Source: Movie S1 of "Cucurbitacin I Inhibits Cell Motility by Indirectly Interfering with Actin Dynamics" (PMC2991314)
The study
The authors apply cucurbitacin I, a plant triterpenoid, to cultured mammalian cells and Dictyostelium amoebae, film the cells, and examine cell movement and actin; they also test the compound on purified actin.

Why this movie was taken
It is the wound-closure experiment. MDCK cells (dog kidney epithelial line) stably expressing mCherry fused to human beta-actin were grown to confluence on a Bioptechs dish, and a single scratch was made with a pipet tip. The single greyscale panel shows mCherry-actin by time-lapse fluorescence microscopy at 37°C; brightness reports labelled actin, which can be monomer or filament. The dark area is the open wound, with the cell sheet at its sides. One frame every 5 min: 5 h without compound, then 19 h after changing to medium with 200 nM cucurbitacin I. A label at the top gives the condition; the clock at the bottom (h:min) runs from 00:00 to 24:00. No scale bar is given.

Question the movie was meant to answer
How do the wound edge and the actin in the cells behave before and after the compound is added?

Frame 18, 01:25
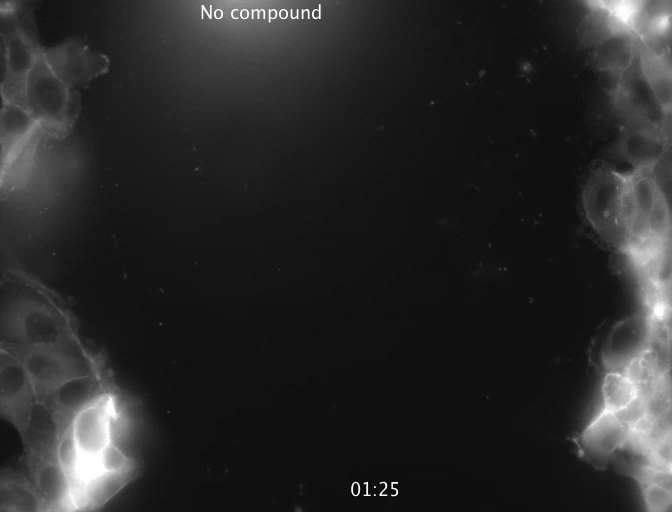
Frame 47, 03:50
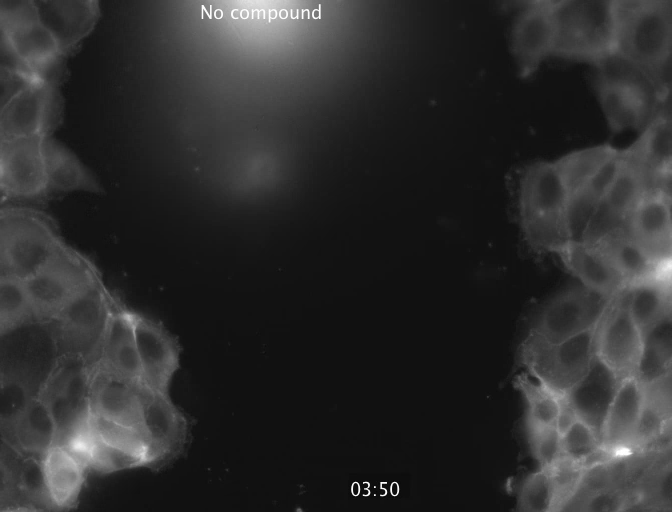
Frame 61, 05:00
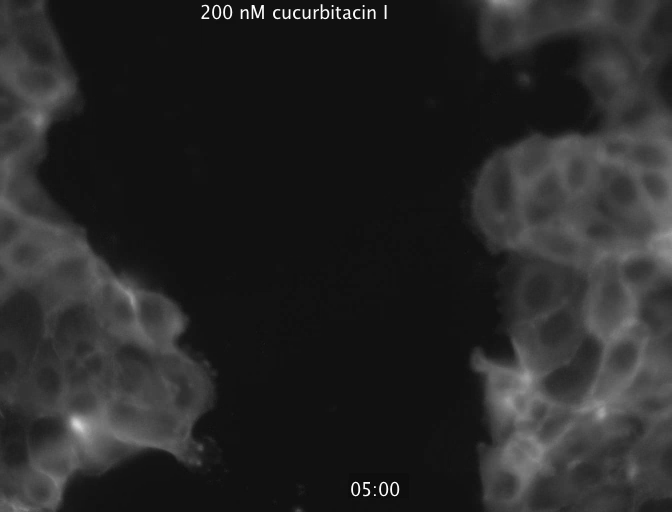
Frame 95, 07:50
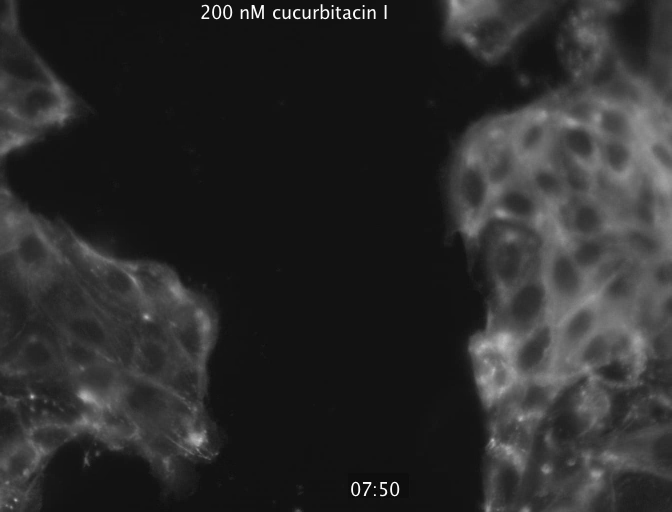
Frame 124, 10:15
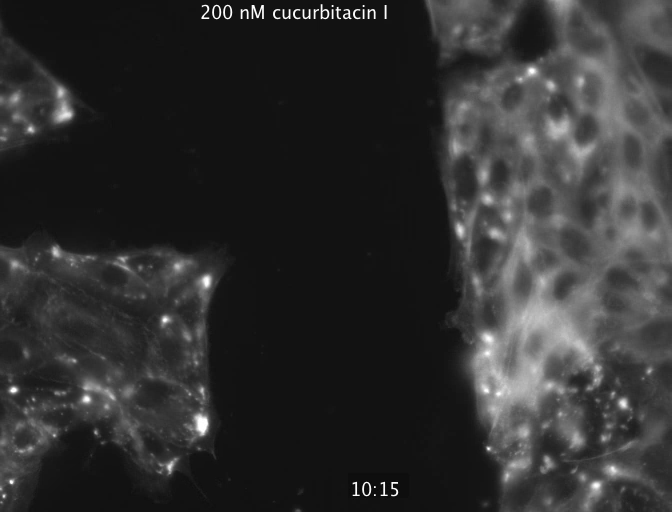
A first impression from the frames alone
The coordinated advance stops well before actin clumps can be seen. Seen: the left lobe loses its broad fringe and both lower margins stall by about 05:15. Bright spots become distinct only from about 06:30-06:55, while contacts and filament-like lines are still present. Inference: visible clumps are unlikely to start the arrest. Early loss of protrusion and later aggregation could be separate effects, or small aggregates below resolution could act first. The medium change happens at the same moment and is an alternative cause of the stall.

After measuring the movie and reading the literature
Wound edge halts before most actin clumps appear
In one movie of dog kidney cells closing a scratch, cucurbitacin I stops the lower parts of the wound edge within about 15 minutes, over an hour before bright actin clumps increase in most of the nearby cells; the authors already say this, although a few bright spots are there earlier.

What cannot be tested comes first: no mock medium change on MDCK cells exists, and no staining shows whether small actin aggregates were present when the edge stopped. The cause of the stall is therefore inferred. The best available repeat, one isolated MDCK cell, does not give a clean separation.

Seen in one wound: before the drug the left lobe advanced at 23 px/h and the right lower margin at 35 px/h. In the lower stretches 15 of 16 advancing edge rows had stopped by 05:10-05:55, and the lobe had lost its fringe and pulled back. Over all tracked rows the count is 27 of 39, rising to 32 of 39 an hour later; the right upper margin slowed more gradually, and the left shoulder and part of the right middle kept going. Frames 61-62 are out of focus, so the exact minute is unknown; sharp later frames and debris registration exclude an optical or stage artefact.

Bright spots came later in most places. In 14 of 15 tiles of the lobe and lower right sheet the lasting rise came 80 min or more after addition, with 0 of 24 false alarms before it; 1 of 15 rose at 10 min. Two bright bodies in the right lower sheet are already present at 05:10-05:15 and persist, so the reader's 'all clump-forming cells' is too wide. Whether these are drug clumps is unknown, and glare may have hidden them before.

In Movie S5 (1 cell) strong spots increase by 20-30 min while small edge gains last to about 33 min. The sheet's longer lag may thus be partly detection or density. B16-F1 lamellae freeze in Movie S3 by eye (the 30 s figure is the authors'); Dictyostelium keep moving.

Best reading: the drug stops protrusion quickly, and visible clumps are a slower effect not needed for the first stall (about 80%). Filament stabilisation or aggregates below resolution acting first remain open.

The source paper says this outright: motility stops within minutes, aggregates take at least 1 h, and they are not what stops the cells, since cells move again while aggregates remain (persisting spots in Fig 7). Fig 3 skips the interval; Fig 6's legend says 'within 1 h', nearer to Movie S5. The nearest other paper opened, on cucurbitacin B, reports actin-VASP clusters at 0.5 h. What remains is timing detail and exceptions from one movie, so the score is low.

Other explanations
(1) Medium change causes the stall. The decisive test, a mock change on MDCK, does not exist in these files. For: same moment, defocus and washed-away glare. Against: slowing lasts hours in most rows; dose series. Sole cause about 10%; contributor in the first minutes about 30%. Dictyostelium moving after addition is weak evidence, another species. (2) Small aggregates or stabilised filaments act first. Test needed: phalloidin at 5-60 min at high resolution; not available. S5 clumps at 20-30 min and early bodies keep it open: about 35%. (3) The lag is partly poor detection in a thick, glaring widefield sheet. S5 and the right upper tiles (5 of 9 never rise, though clumps are seen there by eye later) say detection limits matter: about 45% as contributor. (4) Edge stall is a focus or threshold artefact: sharp frames, three thresholds, kymographs, debris <=1 px speak against: <3%.

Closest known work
Nearest: PMC2991314 (opened), the source itself, with the same order and the same inference; left as new here is only row and tile timing from one movie plus the exceptions. PMC3972149 (opened at passages): cucurbitacin B in melanoma cells, VASP-actin clusters at 0.5 h and cofilin-actin rods by 4 h; same class and early clustering, different compound and cells, no motility timing in the passages read. PMC3751690 (opened at passages): cucurbitacins bind thiols and inhibit cofilin-1 severing; mechanism, not order. PMC6090878 (abstract in search only): cucurbitacin E, Caco-2 migration and cofilin.

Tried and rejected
Stage jump of 81 px at frame 61 from phase correlation: rejected, it followed vanishing glare; debris matching gave <=1 px. Spot percentiles as onset: rejected, they follow focus. Edge traces at bg+22 for right lower after 05:40 and all left-lobe traces after about 12 h: threshold failures. Right rows 340-350 at 5:10-5:55 (59 and 49 px/h): probably a notch closing, but kept as not stopped. DIC frame differences in S5: background varies equally. S3 frame 18 and S5 frames 26-28: bad frames. S2 washout as a mock change: cells already stopped. Earlier wording that only 2 of 5 stretches stop: replaced by row counts, which show a wider stop.

